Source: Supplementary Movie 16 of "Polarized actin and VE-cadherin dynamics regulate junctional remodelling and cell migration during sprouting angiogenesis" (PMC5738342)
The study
The authors use cultured human umbilical vein endothelial cells (HUVEC) and rodent retinas to examine how cell junctions, actin and cell movement behave when new blood vessels form.

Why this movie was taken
It introduces their 3D in vitro angiogenesis model. HUVEC are grown on Cytodex 3 micro-carrier beads (about 400 cells per bead seeded), embedded in fibrin gel with medium containing 10 ng/ml VEGF; CCL-110 cells are seeded on top of the gel. No inhibitor is mentioned for this movie. The file opens with a title card, followed by two panels. Left: 4D phase-contrast time-lapse of coated beads (the large round objects), clock in hh:mm, reading 90:30 at the end; scale bar 150 µm. Right: 3D reconstruction of HUVEC expressing EGFP-p20 (green), a tagged part of the ARP2/3 complex, which builds branched actin; scale bar 20 µm. The right panel has no visible clock in the frame seen; whether it shows time or only a turning view is unsure. The frame interval is not stated.

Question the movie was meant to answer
How do the endothelial cells on the beads behave in the gel over time, and what is the 3D form of the structures they make?

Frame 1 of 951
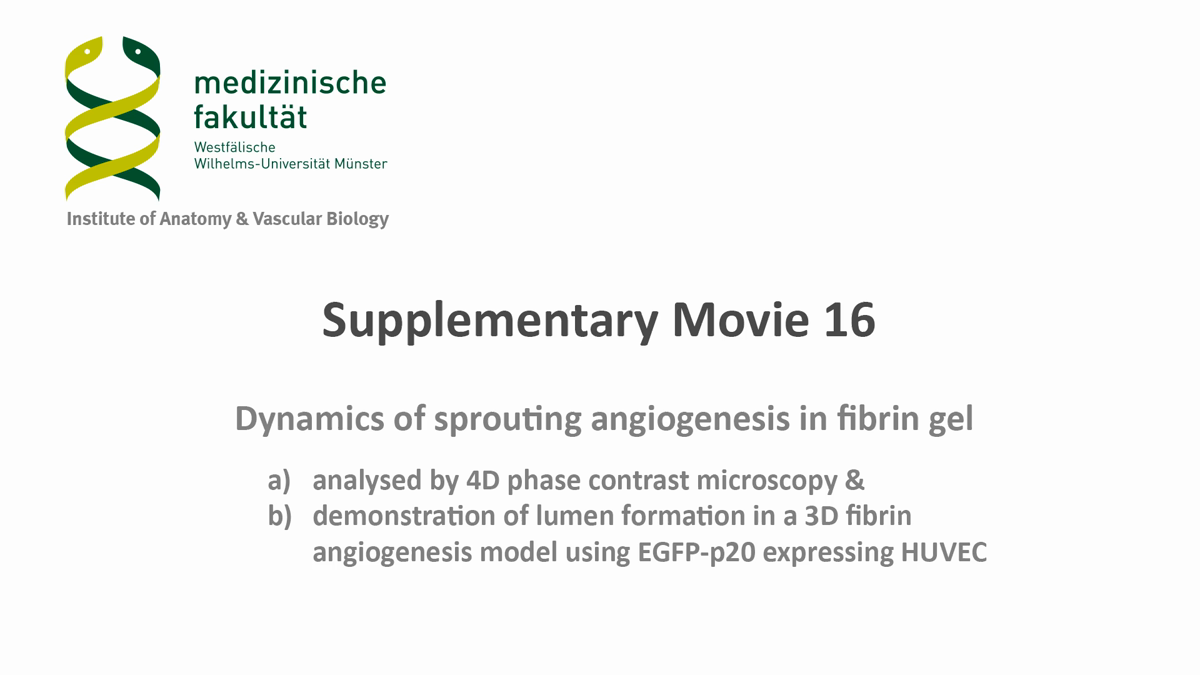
Human umbilical vein endothelial cells coat the micro-carrier beads as a stand-in for the wall of a parent vessel, and the surrounding fibrin gives them a matrix to invade, much like the provisional matrix of a wound. VEGF in the medium activates VEGFR2 on the endothelial cells; the CCL-110 cells, which are fibroblasts, probably add further growth factors and matrix-modifying proteins that help sprouts last and open.

In other angiogenesis models, VEGF and Delta-Notch signalling sort cells into leading tip cells, which extend protrusions and digest matrix, and following stalk cells, which stay joined through VE-cadherin junctions while they rearrange, divide and form a lumen. ARP2/3 builds the branched actin that drives lamellipodia and, in endothelium, small junction-associated protrusions that let cells slide past one another without losing contact. EGFP-p20 reports where that complex sits, though diffuse cytosolic signal would also outline the cell body.

The experiment asks how bead-bound cells become sprouts over days, and whether those sprouts are hollow. This frame is only the title card, announcing sprouting and lumen formation; no cells are visible, so the endothelium's starting state cannot yet be judged, and both claims still need evidence from the coming frames.

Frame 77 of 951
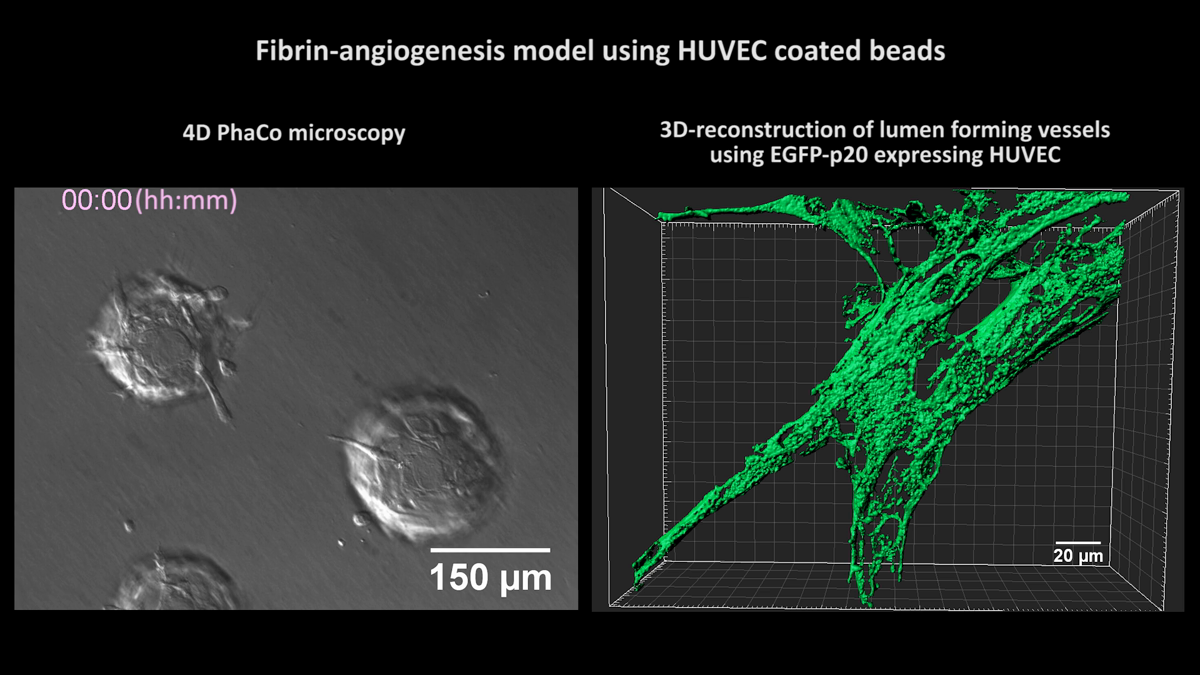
The endothelial cells have already begun to invade the fibrin when the clock reads 00:00, so time zero is the start of recording and not of sprouting. One bead sends out several processes from one side, the longest reaching roughly 60 µm past its surface, while its neighbour has a single thin spike about half as long. This unevenness fits a few cells taking the lead while most stay on the bead, though phase contrast cannot show tip-cell identity. Thin leading processes probably pull on fibrin through integrins as local proteolysis opens a path. The gel between beads is still almost empty.

The EGFP-p20 reconstruction shows a much more advanced structure: a broad, branching trunk, tens of micrometres wide, drawn out into slender extensions. p20 outlines whole cells, so it serves here mostly as a shape marker. The openings may be spaces between strands or surface patches below threshold; this outside view does not yet prove a lumen.

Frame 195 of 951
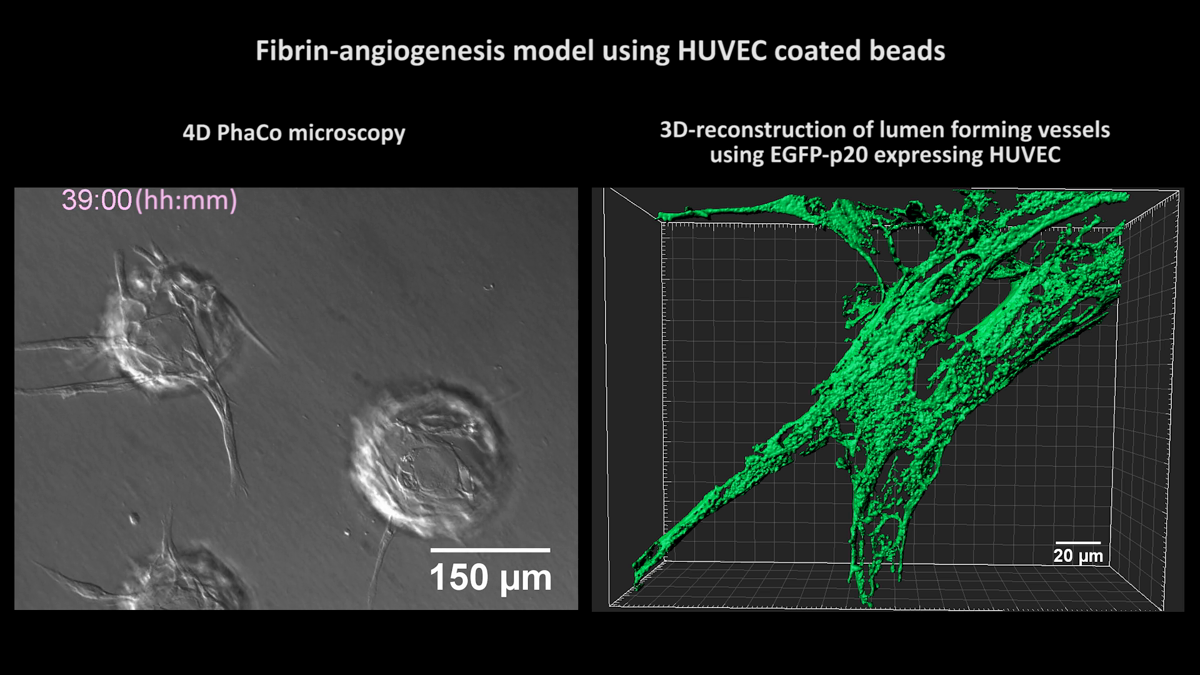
The endothelial cells switch from tentative probing to sustained outgrowth over these 39 hours. The longest early process on the first bead shortens stepwise and is gone by about 03:30, and the neighbour's spike follows by 06:00, so my earlier reading of them as leading the invasion was premature. The stepwise shortening suggests retraction after adhesions in fibrin failed, though some loss of focus is possible.

A new sprout emerges near the lost process by 13:30, and from 20:00 to 39:00 it advances about 60 µm, roughly 3 µm per hour. Strands on the bead converge into its broad base. Its tip is narrow at first, but from about 34:00 it spreads into a small fan with several finger-like processes, as expected of a leading cell testing several paths through the fibrin. Followers probably feed in behind, but cell borders are not resolved. Two more sprouts now run over 100 µm from the opposite side, and a spike points toward the neighbour, which has only one clear thin new process, so beads differ in progress.

No lumen is evident in these sprouts. The p20 reconstruction is unchanged, so it tells us nothing about timing.

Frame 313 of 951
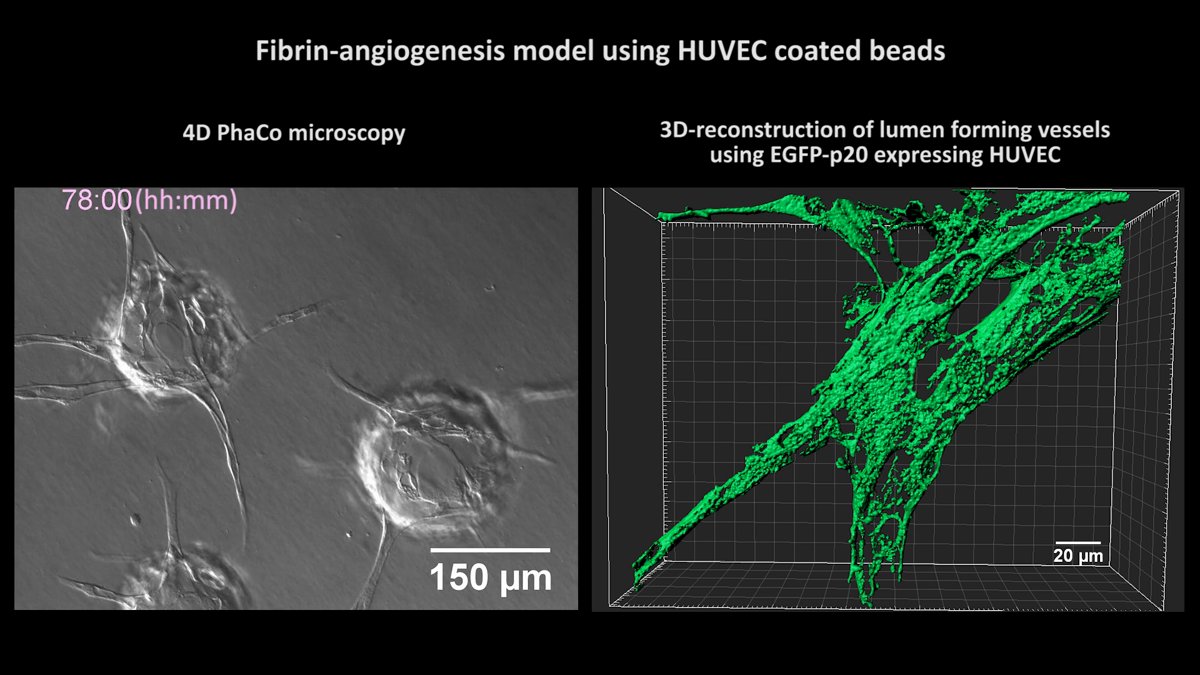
The endothelium now recruits new sprouts while older ones thicken, so the lagging neighbour bead was delayed rather than unable to invade. Its cells send a sprout toward the first bead by about 47:00, and by 78:00 two more extend from the far side. Its original thread widens from under 10 µm to about 15 µm, which suggests that more cells or cytoplasm have moved in behind the tip.

The sprout followed earlier folds its fan back into a narrow tip and stalls until about 45:30, gains roughly 60 µm by 65:00, then barely advances. Invasion therefore comes in bouts, probably limited by adhesion, matrix opening or cell supply. On the same bead, a faint new process is visible by 51:00 and advances about 75 µm by 78:00, close to 3 µm per hour, as an older spike beside it fades. That is consistent with turnover of leaders, though loss of focus is possible.

Paired edges along the thicker sprouts could mark a tube or merely cells side by side, so a lumen remains unproven. Sprouts from neighbouring beads have not visibly joined. The p20 reconstruction is unchanged.

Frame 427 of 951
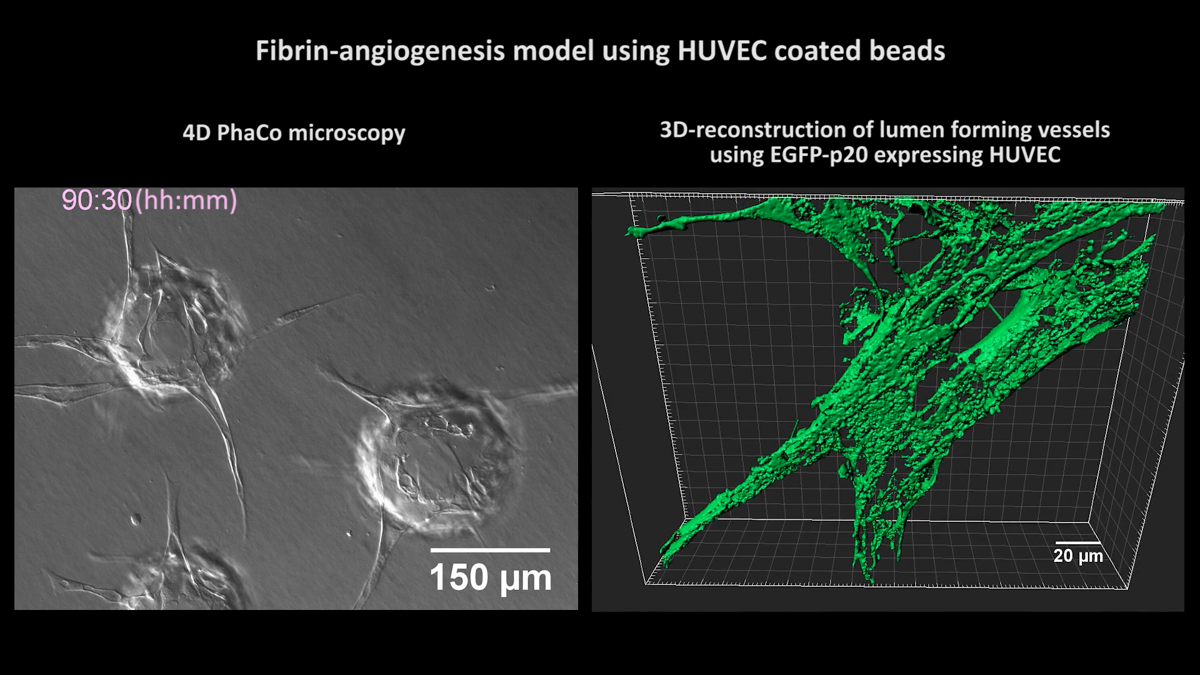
The endothelial cells keep invading until recording ends at 90:30, but unevenly. The process on the first bead that appeared around 51:00 extends its fine tip only about 20–25 µm farther, roughly 2 µm per hour, while a thin link still ties its thicker middle to the bead. The thick part is probably a leader's cell body, with few followers behind it. The sprout that had slowed earlier now loses ground, its tip ending some 10–15 µm farther back. On the neighbour, the shorter of two outer processes shrinks stepwise from about 84:00 and is gone by the end, which suggests retraction, while the longer one beside it remains. Sprouts from different beads have still not visibly joined.

The p20 structure only begins to tilt after the clock stops, so that panel is a turning view of one fixed structure. Tilting exposes a smooth, curved wall beside the largest opening, unlike the rough surface elsewhere. It could be the wall of a lumen or the side of a gap between strands; a cross-section or end-on view is needed.

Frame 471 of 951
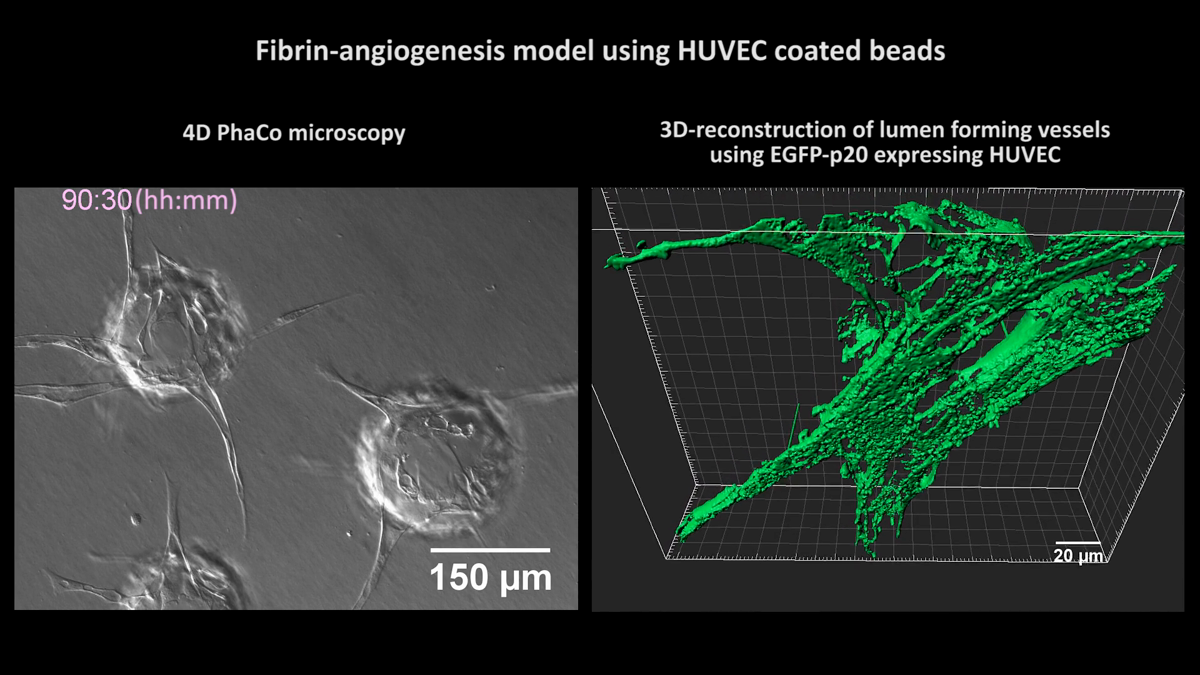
The endothelial cells show no further behaviour here: the bead recording stays at 90:30, and the p20 structure only keeps tilting, so what is new is its form in depth. The cells are not arranged as one flat sheet. A perforated, arching layer now rises behind the main trunk, joined to it by thin bridges, as expected if several cells or branches meet at different depths in the fibrin.

The smooth surface stays visible as the view turns and appears as a curved face about 50 µm long, running parallel to the trunk. That orientation fits the inner, apical face of a lumen better than a random gap, and in other endothelial models the apical membrane is smoother than the matrix-facing side. Yet the space still opens sideways. Its missing wall may be thin cytoplasm below the p20 threshold, or the space may simply separate two strands, so an enclosed lumen remains probable rather than shown.

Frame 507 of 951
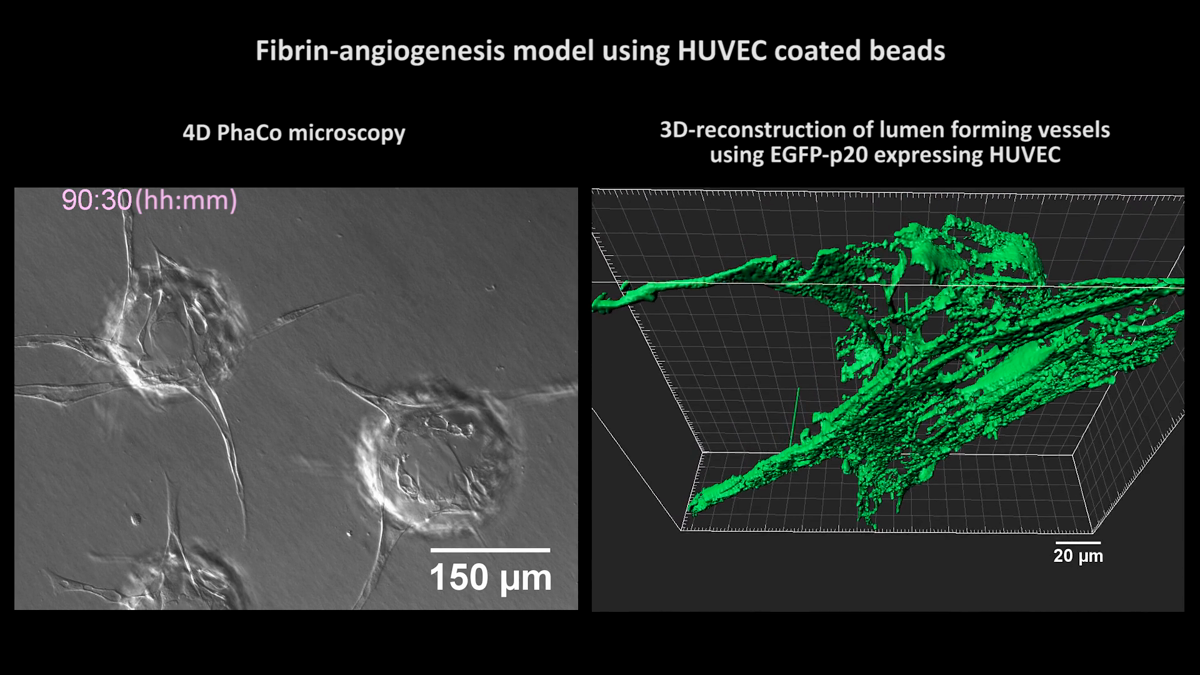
The endothelial cells are not moving here: the bead recording is still held at 90:30, and the p20 structure is only turned further, toward a side view. That view separates the trunk from the arching layer behind it. Open space lies between them, crossed by a few thin strands, and a long slender process runs out from the arch. The cells therefore spread through the fibrin at several depths, and this larger space looks like a gap between branches, not a vessel interior.

The smooth face, still about 45 µm long, stays recessed between the trunk's ridge and a rough outer wall, as a lumen lining might. However, smooth patches now also show on the arch, so smoothness alone is weaker evidence for an apical membrane than I suggested. It could instead mark thick cell bodies with strong p20 signal. The straight spikes, all parallel to the depth axis, are probably reconstruction artefacts, not filopodia. An enclosed lumen still needs a cross-section.

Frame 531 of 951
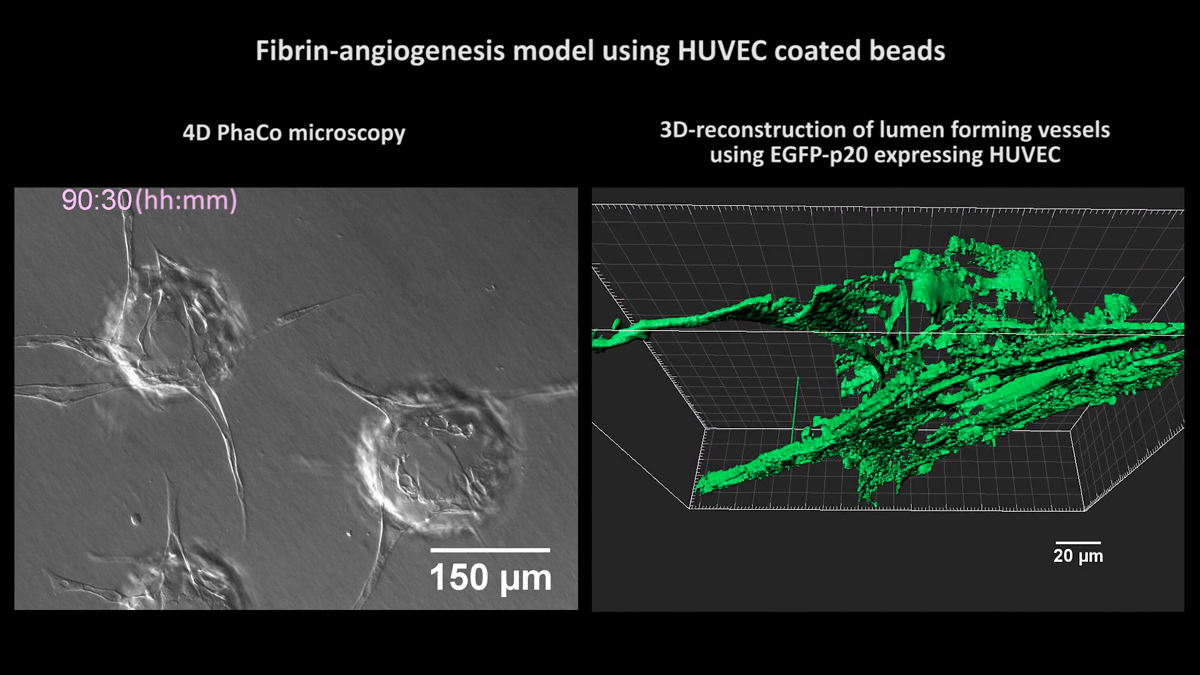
The endothelial cells do not change over this interval: the bead recording stays at 90:30, and the fixed p20 structure only turns a little further toward side view. The turn separates the trunk into long, nearly parallel ridges with a dark furrow between them, so the trunk is probably several elongated cells or cell margins aligned along the sprout axis. In other sprouting models, such alignment accompanies collective elongation, but p20 does not show cell borders here.

The smooth face keeps its length of about 45–50 µm but looks narrower as the rim in front begins to cover it. That fits the floor of a trough running along the trunk, as in a lumen seen through an incomplete wall, though a groove between adjoining strands would foreshorten the same way. Another cell mass comes into view behind the far end of the trunk, adding to the evidence that the network spans several depths. An enclosed lumen is still not shown.

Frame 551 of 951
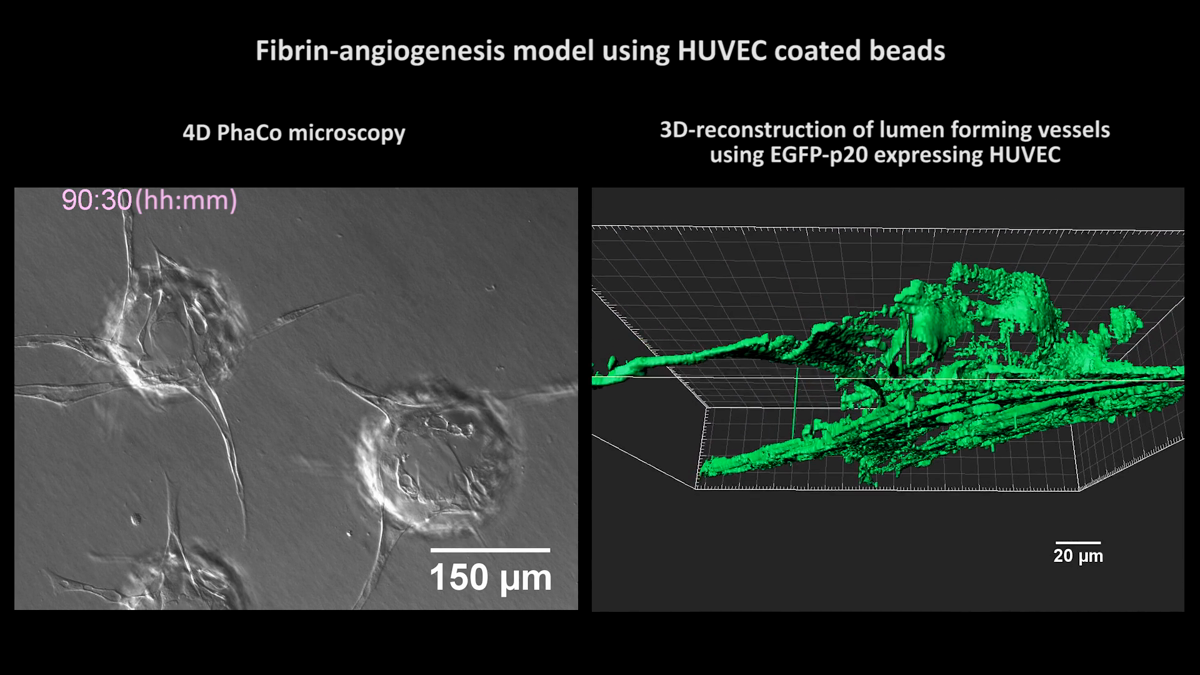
The endothelial cells show no new behaviour: the bead recording stays at 90:30, and the fixed p20 structure only turns closer to edge-on. The trunk now flattens into a thin, layered band while the arch stands roughly 40–50 µm above it, so the trunk is probably a broad, shallow sheet of aligned cells rather than a round cord.

The smooth face shrinks to a narrow sliver between the trunk's ridges, which suggests a shallow surface lying along the sheet, with no sign yet of a roof closing over it. That weakens my reading of it as the lining of a small lumen within the trunk.

The arch now appears to slope down toward the trunk at its far end, though overlap in this view could mimic contact. I was therefore too quick to call the larger space a gap between branches: arch and trunk could be opposite, incompletely labelled walls of one wide lumen, or separate branches. Only an end-on view or cross-section would decide.

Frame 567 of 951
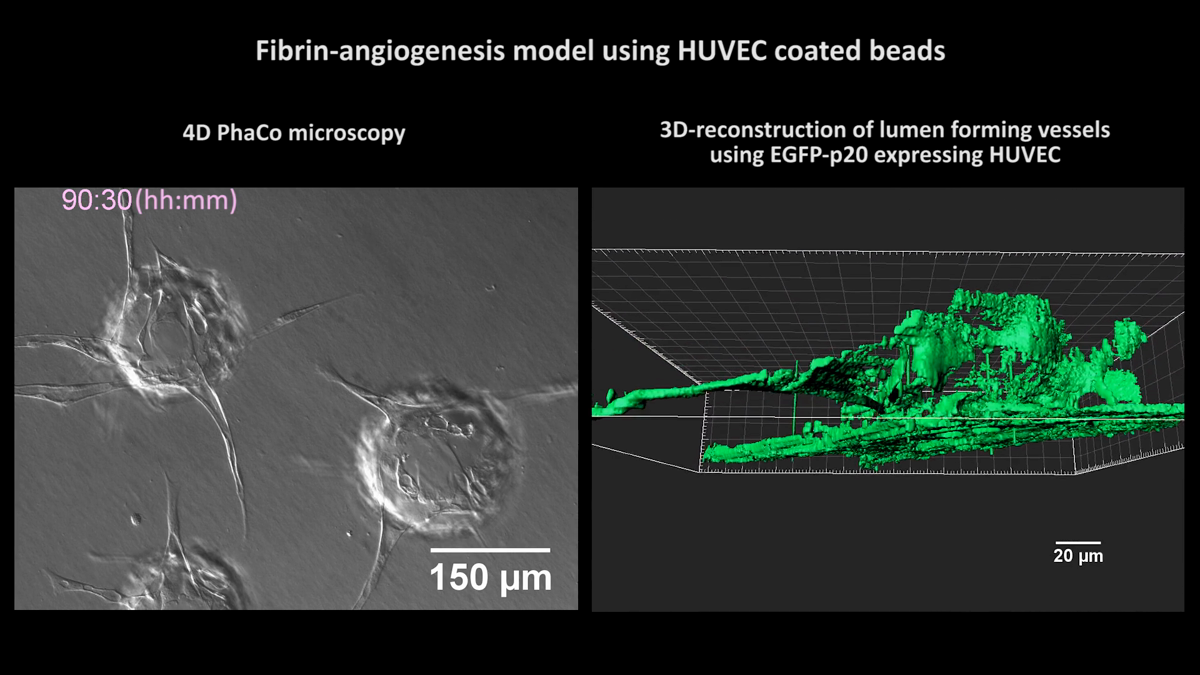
The endothelial cells show no new behaviour: the bead recording stays at 90:30, and the fixed p20 structure only turns almost edge-on. The trunk is now a band roughly 15 µm deep, which confirms a thin sheet of elongated cells. Its smooth face has vanished from view, as expected for a shallow patch lying along the sheet, so it offers little support for a small lumen within the trunk.

The arch still rises about 50 µm above the sheet, and its lower edges appear to meet the sheet toward the far end. That makes a floor and roof around one wide space more plausible, though cells at different depths could overlap in this view. Beneath the far cell mass, a small arched opening about 10 µm wide comes into view. It could be a passage into such a space or merely a gap between cell attachments; the large holes in the roof still leave a closed lumen unproven.

